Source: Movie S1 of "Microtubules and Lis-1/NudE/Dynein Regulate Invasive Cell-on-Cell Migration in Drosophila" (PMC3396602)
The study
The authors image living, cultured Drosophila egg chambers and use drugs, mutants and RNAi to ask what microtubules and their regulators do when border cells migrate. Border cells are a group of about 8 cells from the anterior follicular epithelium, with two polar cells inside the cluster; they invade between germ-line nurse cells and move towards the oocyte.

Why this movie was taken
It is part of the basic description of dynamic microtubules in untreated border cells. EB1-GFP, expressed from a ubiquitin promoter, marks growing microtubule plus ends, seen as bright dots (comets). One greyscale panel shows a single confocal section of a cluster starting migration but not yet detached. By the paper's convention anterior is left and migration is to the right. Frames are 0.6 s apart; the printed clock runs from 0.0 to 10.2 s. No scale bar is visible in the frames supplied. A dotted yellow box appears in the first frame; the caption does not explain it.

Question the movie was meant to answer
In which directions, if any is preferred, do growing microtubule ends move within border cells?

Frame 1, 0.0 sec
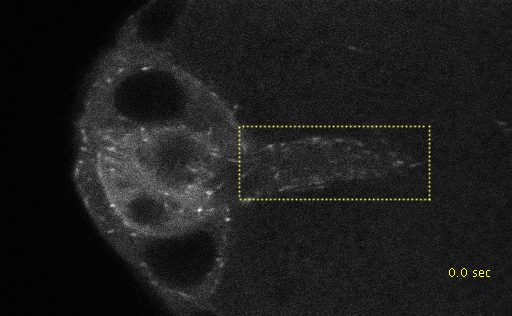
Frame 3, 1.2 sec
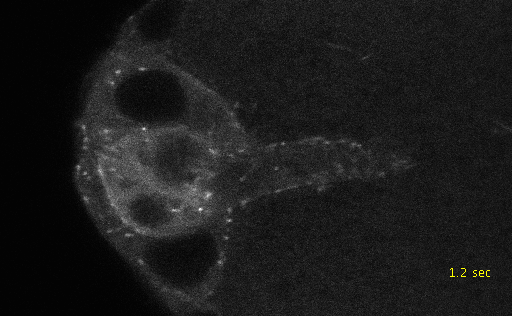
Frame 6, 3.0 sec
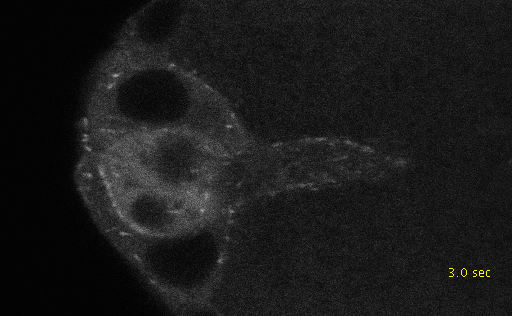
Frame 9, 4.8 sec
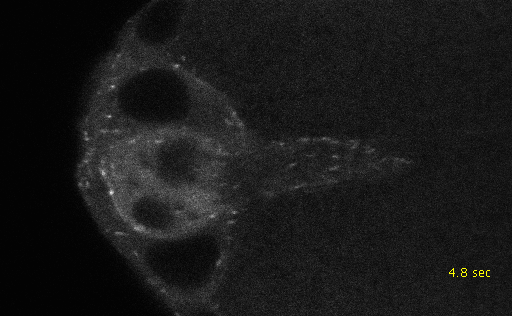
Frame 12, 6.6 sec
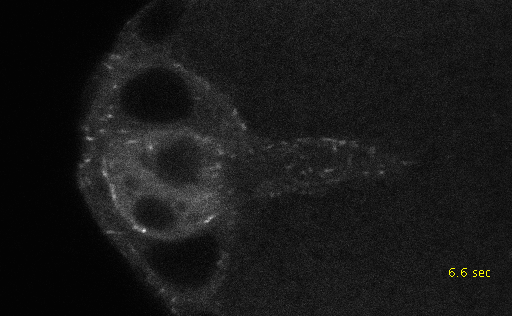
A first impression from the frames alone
Growing plus ends sort by side: tipward on one flank, mostly rearward on the proximal half of the other. Seen: a distal comet on one flank advances toward the tip in frames 3-9, and a more proximal one does so through most of the movie. On the opposite flank, comets in the half nearer the cell bodies step rearward in frames 1-8, and another does so midway along in frames 13-15. Readable interior tracks run rearward in frames 8-13. Established: a centrosome or nucleus-side source alone would be expected to give mostly tipward plus ends. Inference: the protrusion may hold two spatially separated arrays, for example an antiparallel loop under the cortex, a second minus-end source near the tip or one flank, or two apposed processes from different cells. No nucleus for the protruding cell lies in this section and the base is broad, so single-cell identity is not shown.

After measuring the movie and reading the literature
Microtubule growth is mixed on both protrusion flanks
In the long arm of one fly border cell cluster, growing microtubule ends move both toward and away from the tip along both edges, so the proposed split by side is not supported; mixed directions are already in the source paper, and only a tentative base-versus-tip difference is left.

What could not be tested comes first: this is one cluster, one optical section and ten seconds, with no second EB1 movie supplied and no membrane or minus-end marker. Repetition, cell identity and cause are therefore open.

The question was whether growing microtubule ends sort by side in the long protrusion: tipward on one flank, rearward on the proximal half of the other. The comets the first reader named are mostly real. After removing a small drift, kymographs and strips show tipward growth on the distal upper flank, rearward growth on the proximal lower flank and rearward interior comets. A gap-free tracker finds far more directed tracks than shuffled frames give (31 against 2.75).

The side rule fails the count. With the same region filter on both flanks, the upper has 7 tipward and 6 rearward tracks and the lower 5 and 6, p = 1.0; no setting gave p below 0.20. My first filter had clipped rearward comets at the upper base, and my first repair looked only at that flank; the symmetric recount and a matching lower-flank montage replace it. Against my reading, the lower proximal flank is mostly rearward (4 of 5), and a looser tracker gave a contrast of p = 0.009, but that compares distal upper with proximal lower and so mixes side with distance from the base.

Distance from the base is the better candidate. On the flanks the proximal half has 4 tipward and 9 rearward tracks, the outer half 8 and 3. With a scanned boundary the corrected p is 0.06; shorter tracks give 0.005 but include about one false track in five, and the longest tracks give 0.38. I chose this split after seeing the data, so it is a hint.

The source paper supports the ordinary part. Fig 1G follows ten comets in this movie; as I read the trails, two rearward ones lie on the upper flank beside tipward ones, and the tip comet runs rearward, which also weighs against a strict base-versus-tip rule. Across 131 tracks from seven movies, front-cell comets go inward about twice as often as outward, and the text says the bias is incomplete. Fig S2 tracks EB1 only in follicle cells.

A loop, a second source on one side or two apposed cells is not needed, though two cells cannot be ruled out. Tip-based minus-end organisation has precedent in fly dendrites (PMC13739272), but nothing here tests it. Binning comets by flank and by distance from the base, in many clusters imaged in volume, would decide.

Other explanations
1. Base-versus-tip pattern on both flanks: rearward near the cell bodies, tipward in the outer half. For: 4T/9R vs 8T/3R of 24, and 7T/13R vs 15T/3R of 38 shorter tracks, same sign on both flanks; upper energy asymmetry flips at x about 315. Against: split found after looking; corrected p 0.06 and 0.38 with stricter tracks; short tracks include about 9 false of 46; authors' distal track 6 and tip track 1 are rearward; authors' pooled front-cell bias is inward. About 25-30% as real in this cluster, less as a general rule.

2. Side-sorted antiparallel arrays or subcortical loop (first reader). For: lower proximal mostly rearward. Against: a check side counts. About 5%.

3. Two apposed processes from different cells. For: no membrane marker, so not excluded. Against: authors call it the front part of the front cell; comparable extensions in Movie S5 and Fig S1 look like one front cell (different clusters). Not needed; untested; about 5-10%.

4. Drift or linking artefact. Drift 0.16 px/frame vs 1-2 px/frame steps; 5-frame tracks 24-31 vs 2-3 false. Motion is real; some long tracks may be stitched.

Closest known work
Nearest, opened: PMC3396602 (source): same cells, same movie, mixed directions with inward bias; not split by flank or axial position. What is left as new: the negative side test, and the unproven base-versus-tip trend.
PMC13739272 (opened, passages): Drosophila c4da dendrites, EB1 comets exclusively retrograde in third-instar controls, 16-32% anterograde when Shot is lost, tip-based mechanism; neurons, no side sorting in passages read.
PMC5893312 (opened, passages): cancer cells in 3D, microtubule-filled protrusions and EB1 tracking; no direction by flank in passages read.
PMC4943857, PMC4958304 (abstract openings only): Patronin/Shot noncentrosomal sources in Drosophila oocyte/epithelia; not border cells.
No border-cell paper sorting comets by side or axial position surfaced in seven searches; weak evidence of absence.

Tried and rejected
Loose gap-closing tracker: striking contrast p = 0.009, rejected because it confounds side with axial position, carries thousands of noise fragments and stitches comets. Lag-1 cross-correlation: lower proximal about -2, distal upper about +1 px/frame, upper proximal slightly negative, so not a clean side effect. Energy asymmetry: not decisive, half-movie splits often change sign. My first correction added rearward comets by eye on the upper flank only, which was one-sided; replaced by the same widened filter on both flanks and a matching lower-flank montage.

